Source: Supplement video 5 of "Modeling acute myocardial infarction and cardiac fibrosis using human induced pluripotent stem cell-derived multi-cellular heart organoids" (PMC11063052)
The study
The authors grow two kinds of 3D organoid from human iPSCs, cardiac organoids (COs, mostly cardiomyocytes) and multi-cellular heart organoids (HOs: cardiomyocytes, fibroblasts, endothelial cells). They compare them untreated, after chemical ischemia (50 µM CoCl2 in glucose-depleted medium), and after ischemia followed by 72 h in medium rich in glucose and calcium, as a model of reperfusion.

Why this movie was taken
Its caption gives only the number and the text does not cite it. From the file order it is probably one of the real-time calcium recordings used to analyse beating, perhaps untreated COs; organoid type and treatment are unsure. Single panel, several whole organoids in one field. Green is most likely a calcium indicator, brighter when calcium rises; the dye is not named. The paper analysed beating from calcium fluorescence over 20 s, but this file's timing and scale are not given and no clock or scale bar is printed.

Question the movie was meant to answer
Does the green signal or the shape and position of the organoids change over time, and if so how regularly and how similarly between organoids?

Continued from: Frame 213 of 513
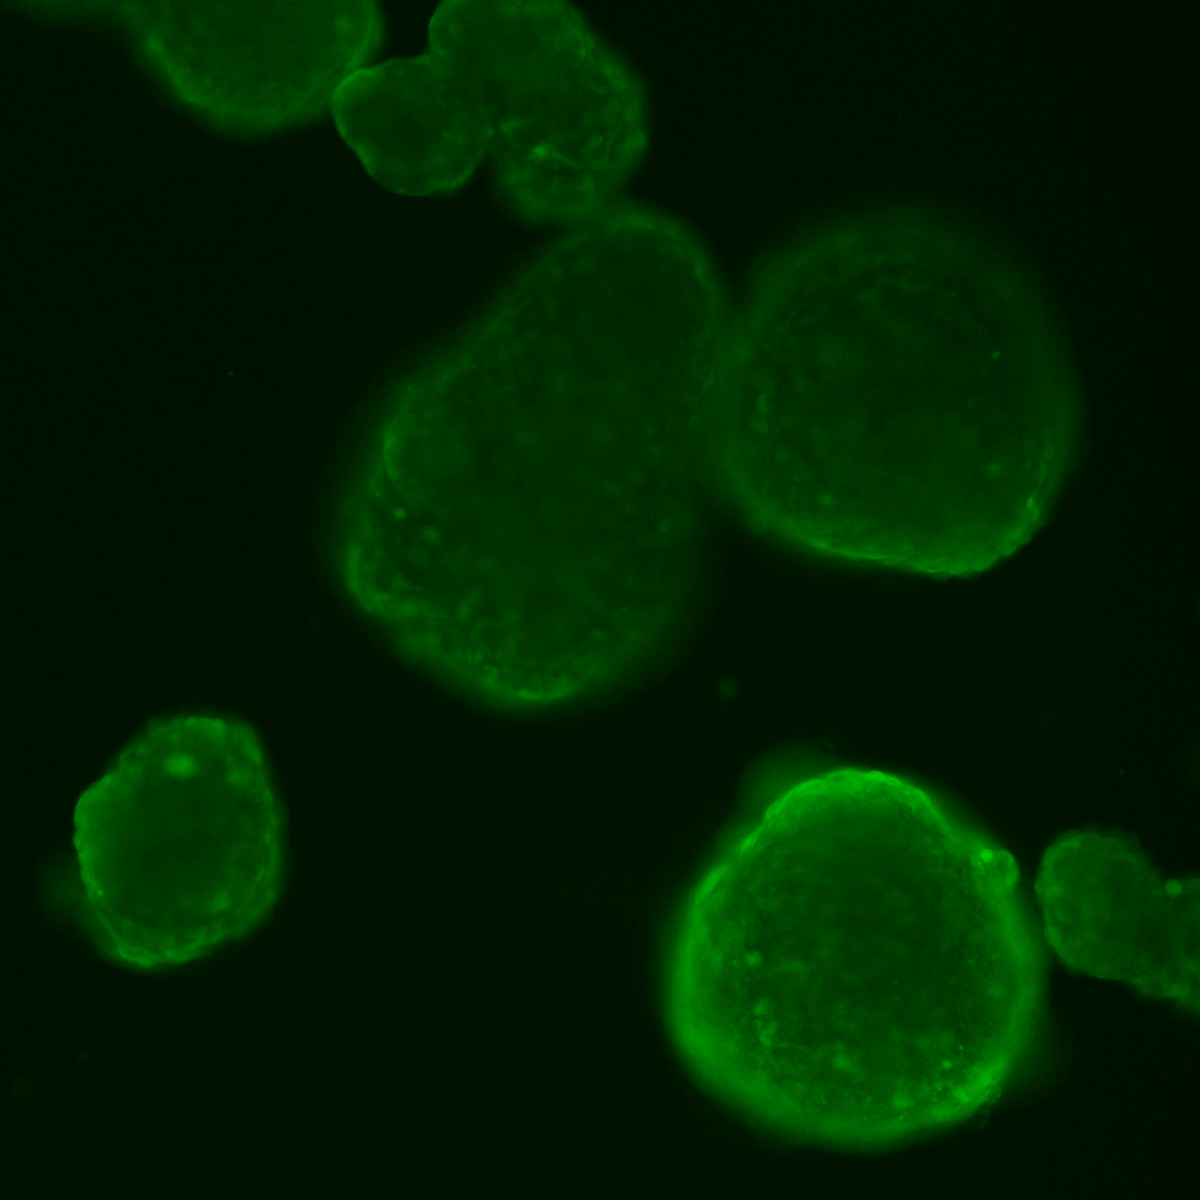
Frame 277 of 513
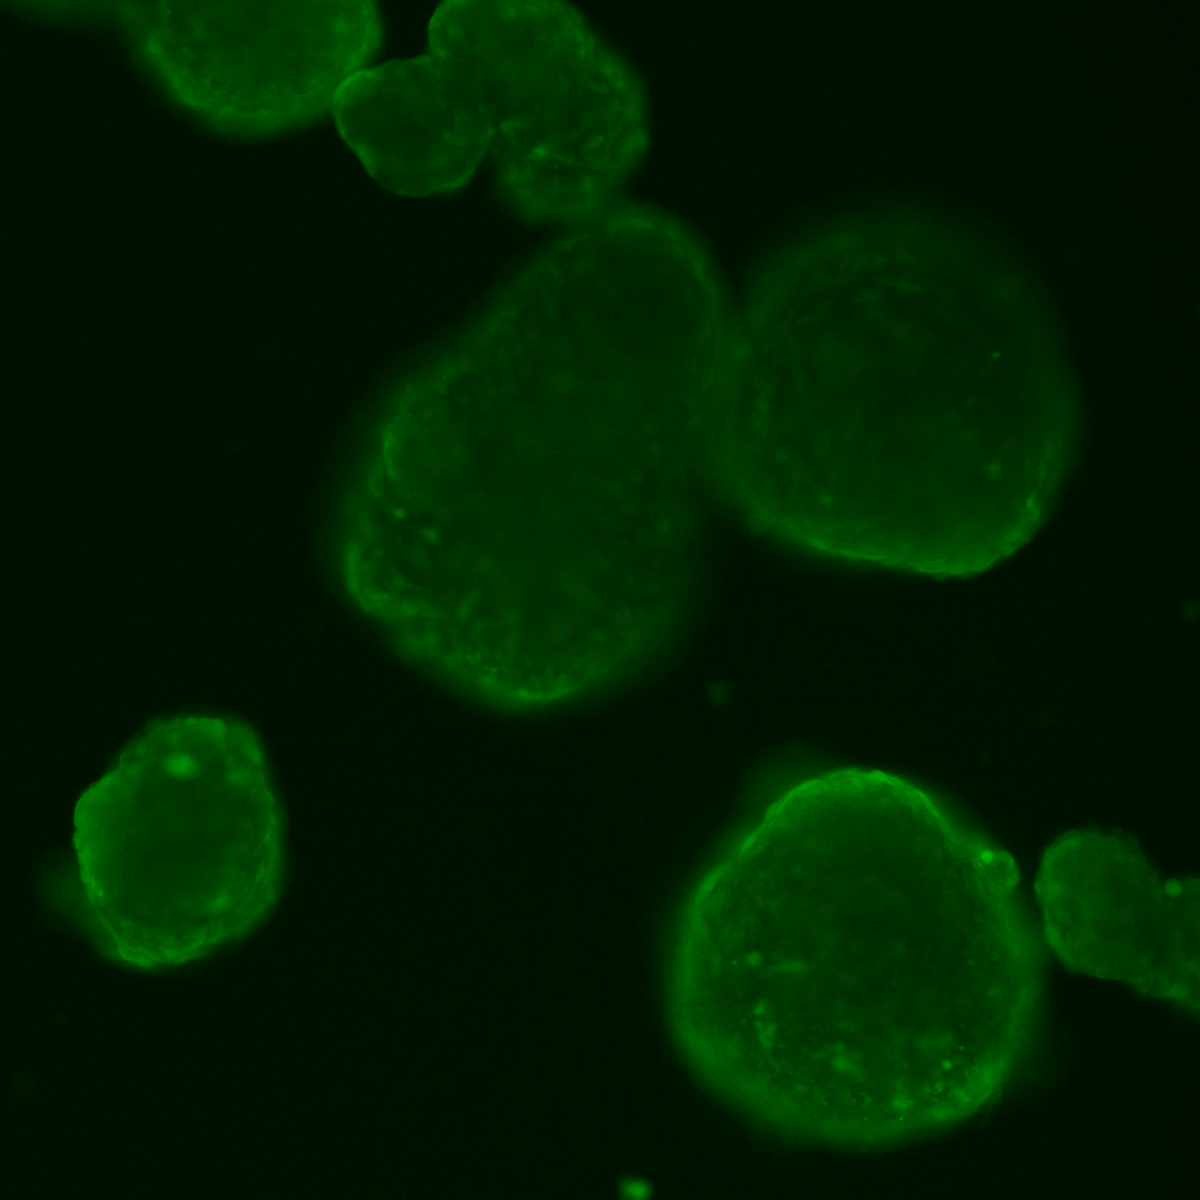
The elongated organoid fires again from frame 240 and peaks by 243, keeping its slow rhythm at about 60 frames since the last beat. The calcium rise is again strongest along the free flank, so the same pacemaker region probably starts each beat. The round neighbour is still dim at 245 but bright throughout from 246, about six frames after the elongated one began, much as at 49–56. This ends a pause of about 50 frames. The repeated close pairing of the two leaves weak electrical or stretch-mediated interaction open, though the order has differed between pairs.

The large lower organoid fires at 240 and 269 and is clearing calcium at 277, so its cycle stays near 29 frames. Its lobed neighbour fires in the span 222–231 and again at 258, and each time the large one follows, by 11 frames in the second case. The long bright phase of the lobed one before 234 is a single beat, because one image stands still for ten frames there.

The upper lobed organoid fires at 232, about 246 and 263, fitting its 16-frame cycle. The small isolated organoid is bright in the spans 222–231 and 246–257, broadly as expected.

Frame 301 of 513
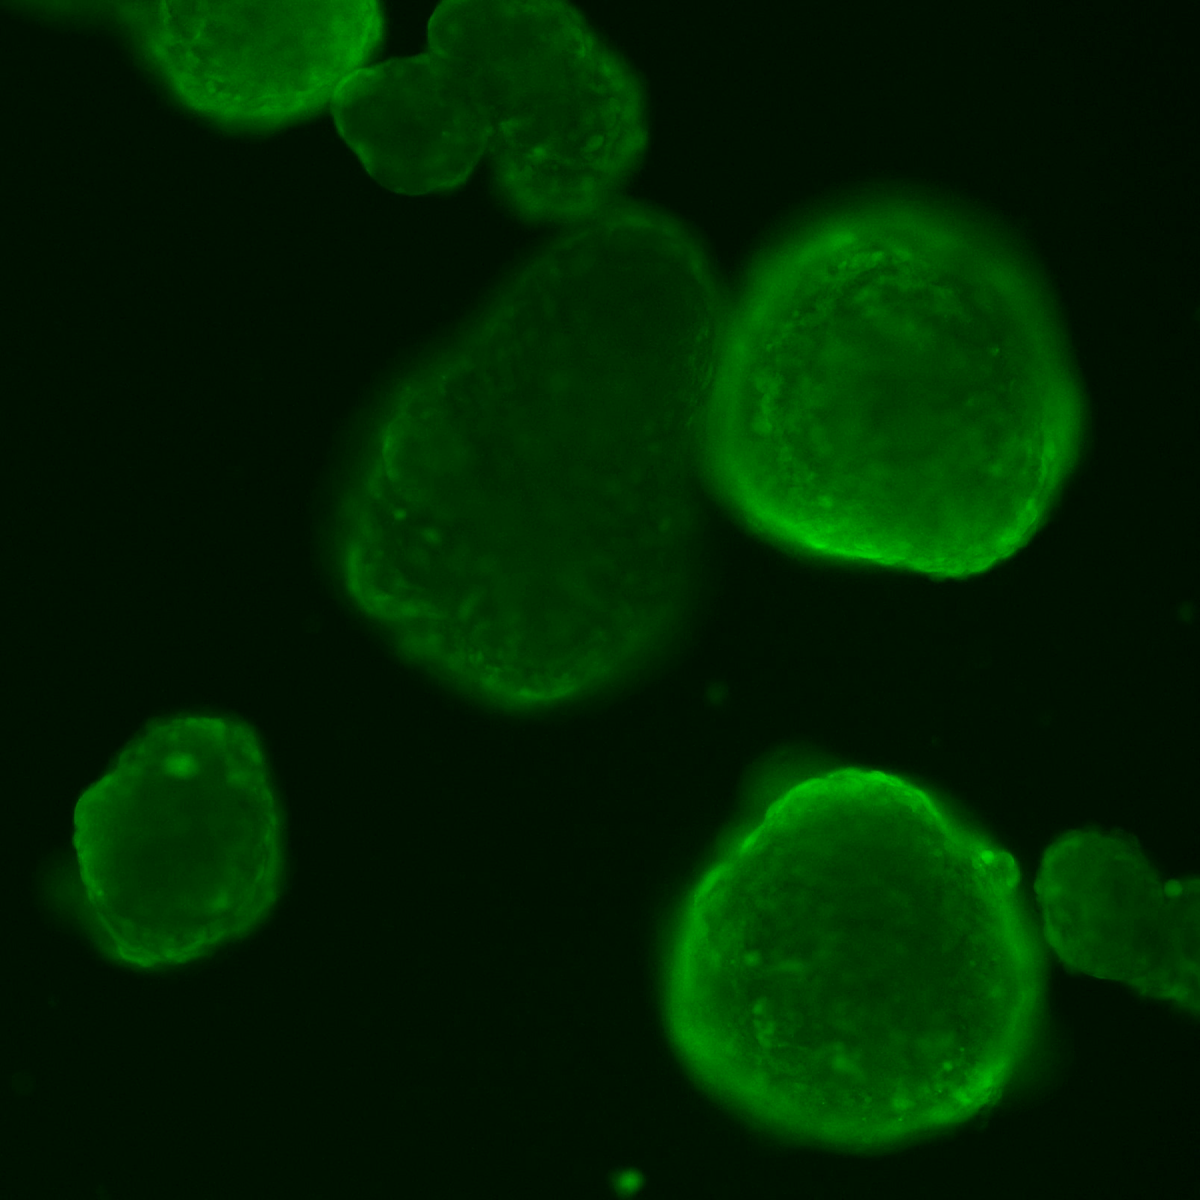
The round organoid fires throughout between frames 298 and 301, about 50 to 55 frames after its beat near 246. Its elongated neighbour stays dim up to 301, so this beat probably arose from the round organoid's own erratic pacemaker and has not visibly crossed the contact so far.

The large lower organoid and the upper-edge one fire in the same window without touching the round one, so this is probably chance. The large lower one rests from about 282 to 297 and starts at 298, exactly 29 frames after 269. The lobed organoid beside it fires at 287, also 29 frames on, so the 11-frame lag holds again. That lobed organoid still keeps more than a third of its rise at 293, in line with its usual slow clearance.

The upper lobed organoid peaks at 280 and 295, still on its 16-frame cycle, and the small isolated one begins at 277 and is bright by 280, about 27 frames on. The regular pacemakers therefore continue undisturbed beside the round organoid's variable one.

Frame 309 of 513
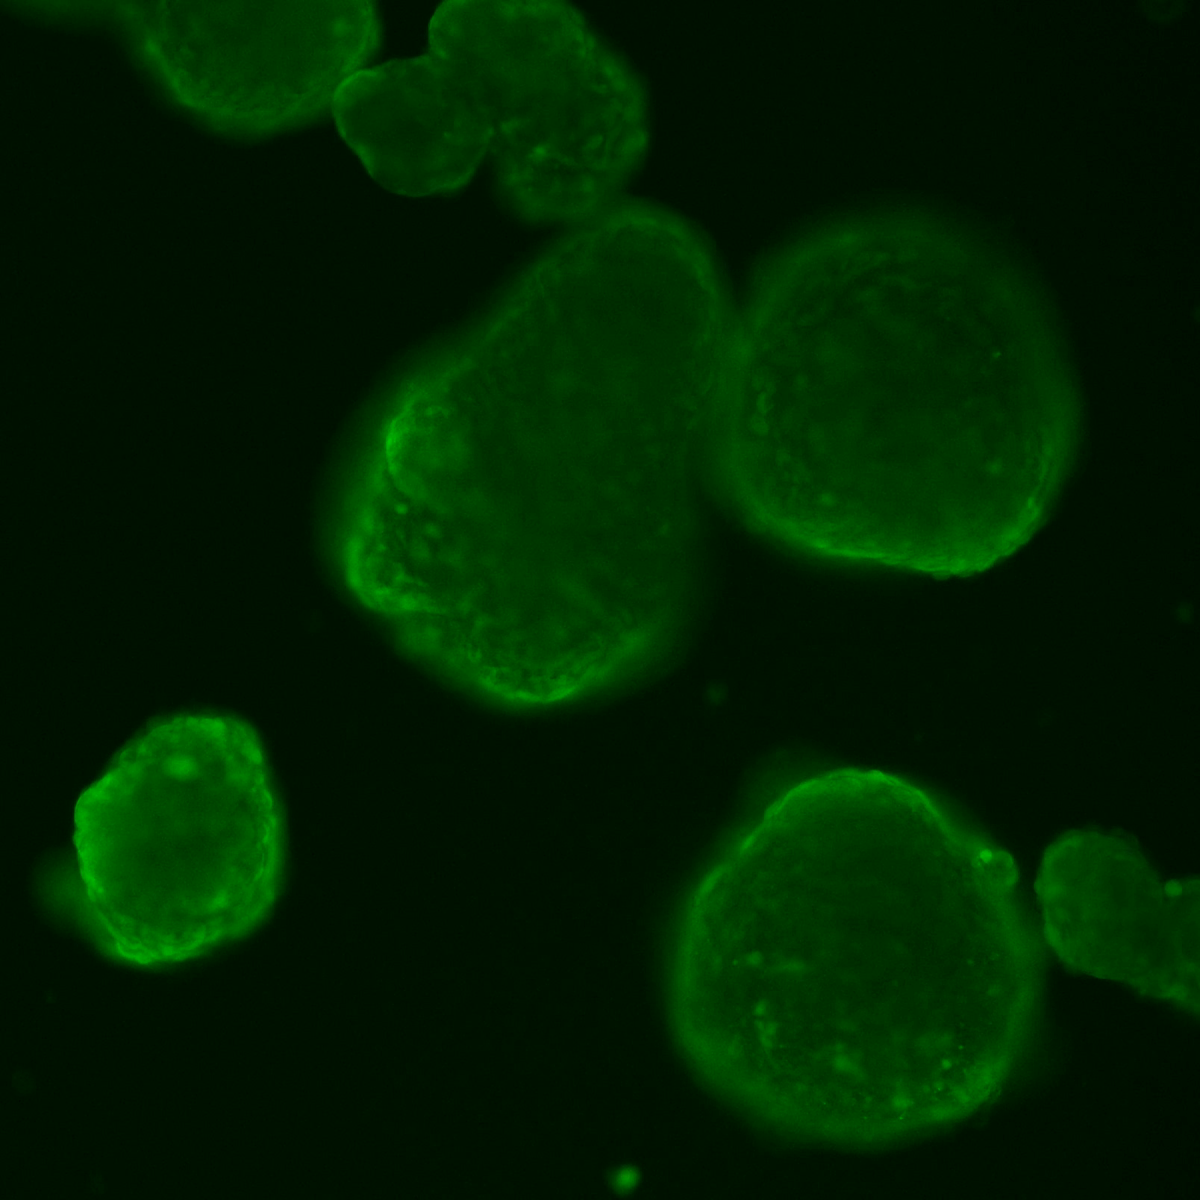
The elongated organoid fires about 63 frames after its beat at 240, extending a slow rhythm of roughly 60–68 frames. Calcium is already rising along the free flank and lower end at frame 303, is strongest at 306 and is falling by 308, while the tissue near the round organoid brightens little. The round organoid fired a few frames earlier, the same order as near 170–178, so a slowly conducted or stretch-mediated trigger cannot be excluded. A rise strongest far from the contact, on schedule, still favours the organoid's own pacemaker.

As the elongated organoid's calcium peaks, its free flank moves inward and its narrow end moves down toward its own body while the round neighbour relaxes. This is most simply the elongated organoid's own contraction, with only a small earlier tug from the round one.

The round and large lower organoids clear calcium to about a quarter of their rise by 308, and the upper-edge one falls with them. Release has ended in all three, and uptake and extrusion are still finishing. The small isolated organoid fires by 306, about 27 frames after its last beat, keeping its regular cycle.

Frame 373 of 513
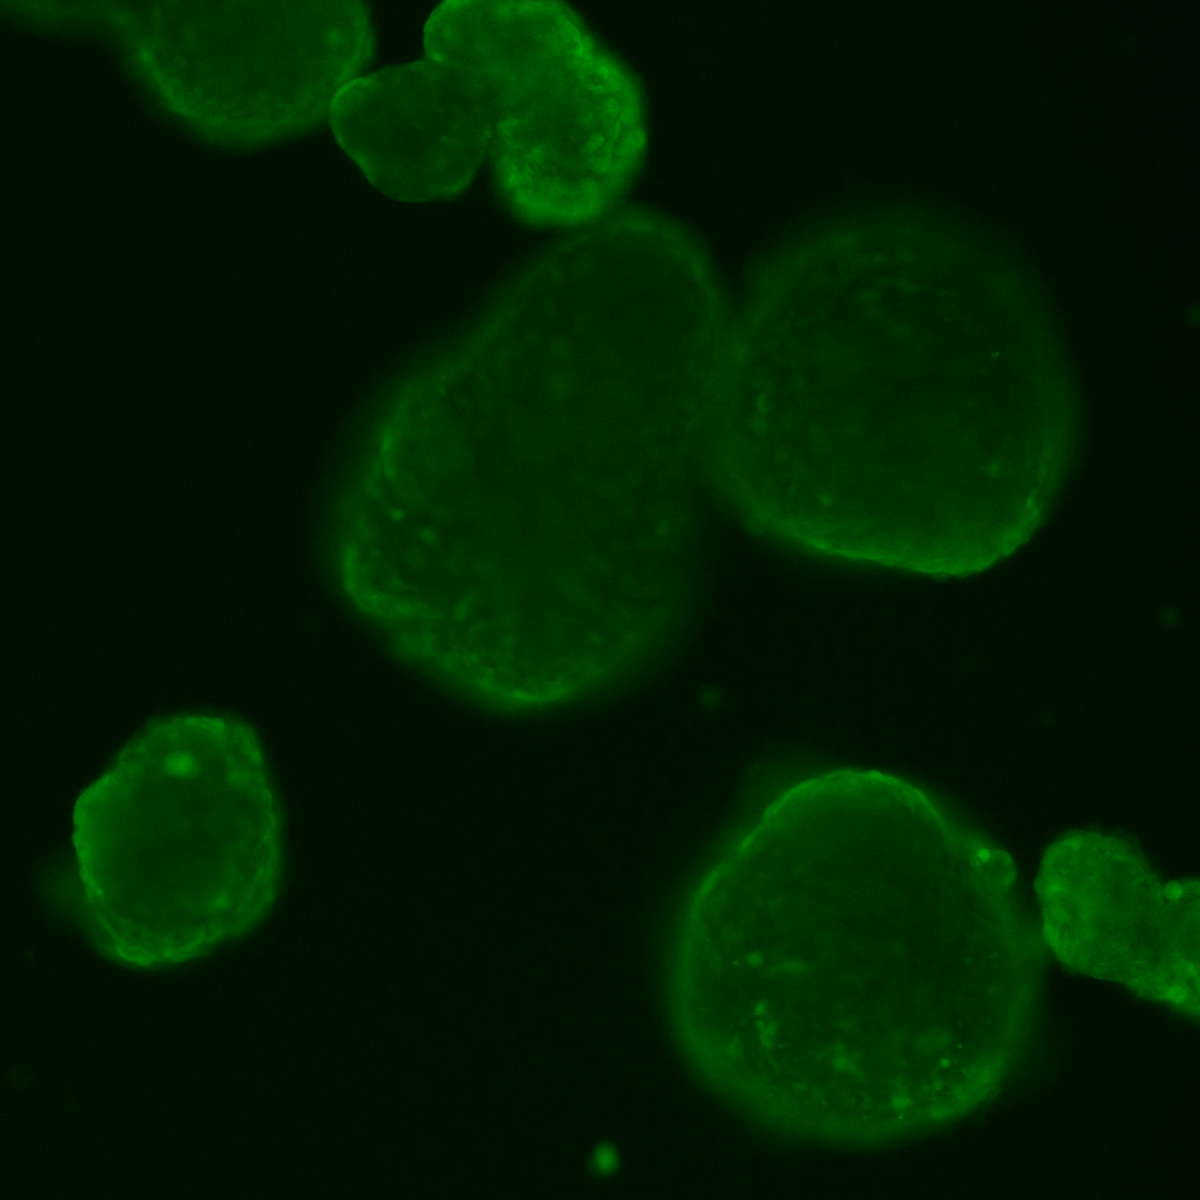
The organoids keep releasing and clearing calcium on their own schedules. The large lower organoid is bright in the span 324–331 and again from 355, so its cycle stays near 29 frames. Its lobed neighbour fires at 316, in the span 339–346 and again now at 373, and the large one has followed each of the first two within roughly 8 to 16 frames; still images hide the exact lag. The shared period, kept since the start, continues to favour slow interaction over briefly matched rates.

The round organoid fires twice, in the span 332–338 and again at 355–357, and is back at rest now. These intervals, about 31 and 23 frames, are short for it. Its elongated neighbour stays dim in both beats, so excitation again does not visibly cross the contact. The elongated organoid's next beat was due around 363–371; no transient appears in any image since the last one, so its slow rhythm is now late.

The small isolated organoid fires near 332 and 357, two cycles of about 26 frames. The upper lobed one fires at 357 and 373, still on its cycle near 16.

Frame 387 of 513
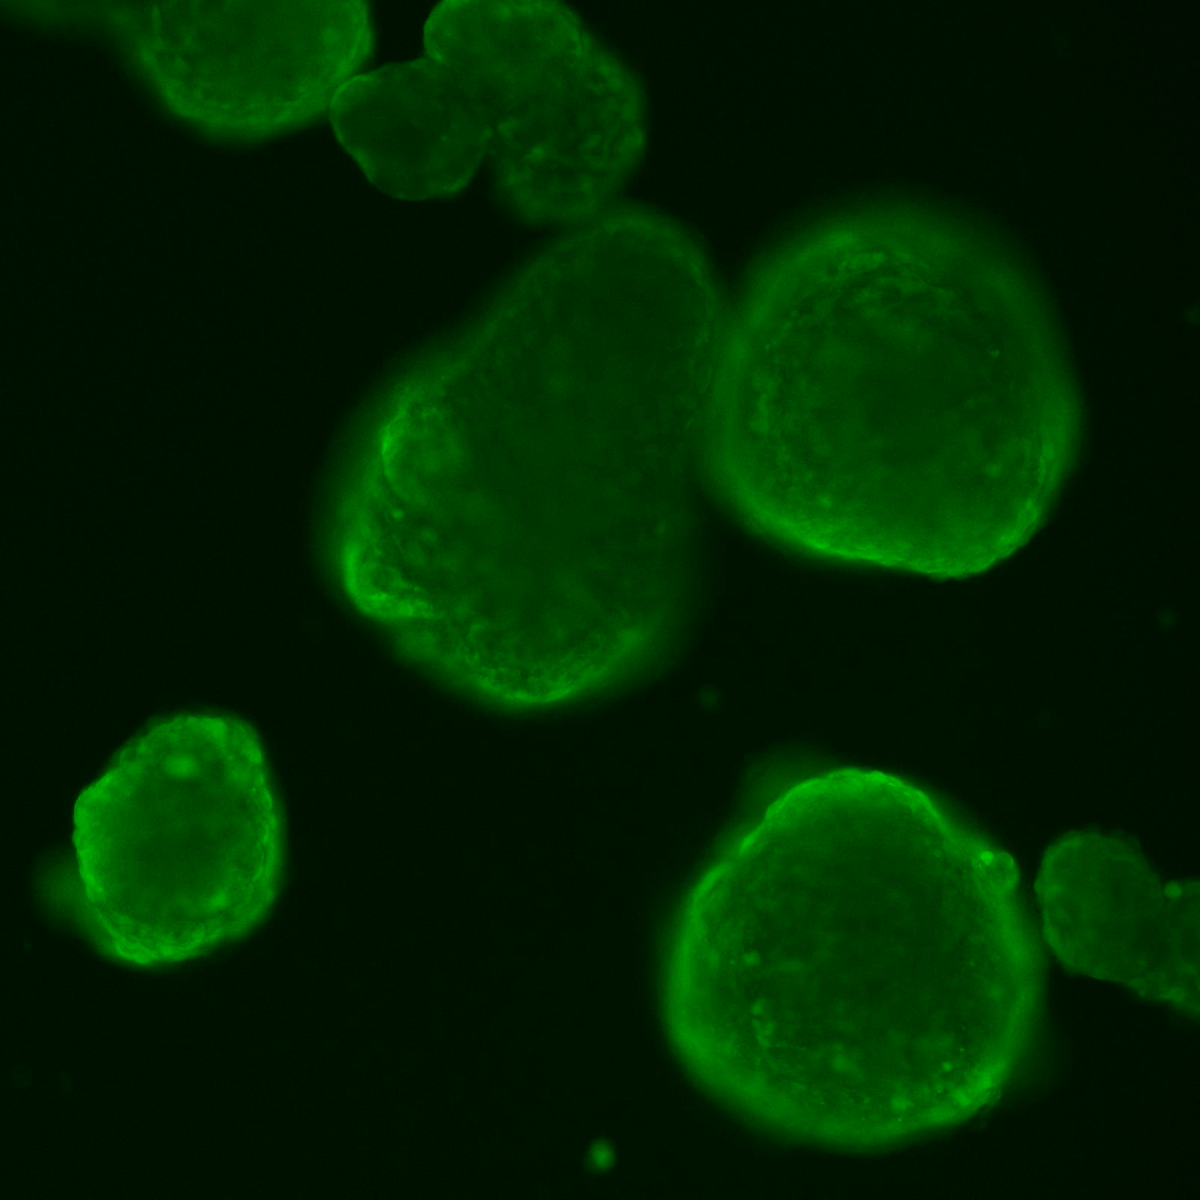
Five organoids release calcium within a few frames of each other, after the two lobed ones have cleared theirs to near rest by about frame 382. The upper-edge and large lower organoids are bright by 384, and the round, elongated and small isolated ones by 386, when the upper-edge one is already falling. Most do not touch, so drifting pacemaker phases probably explain this cluster, and the regular ones are simply on schedule.

The elongated organoid's overdue beat comes about 83 frames after the one at 303, so its slow rhythm can lengthen. Its free flank and lower end again dominate while the contact side brightens little. The round neighbour fires throughout in the same image, about 31 frames after 355. Their beats have fallen within ten frames of each other every time the elongated one has fired, which keeps occasional interaction possible, but the changing lags argue against reliable conduction.

The large lower organoid beats 29 frames after 355, and once more 11 frames after its lobed neighbour at 373. The small isolated one keeps its cycle at about 27.

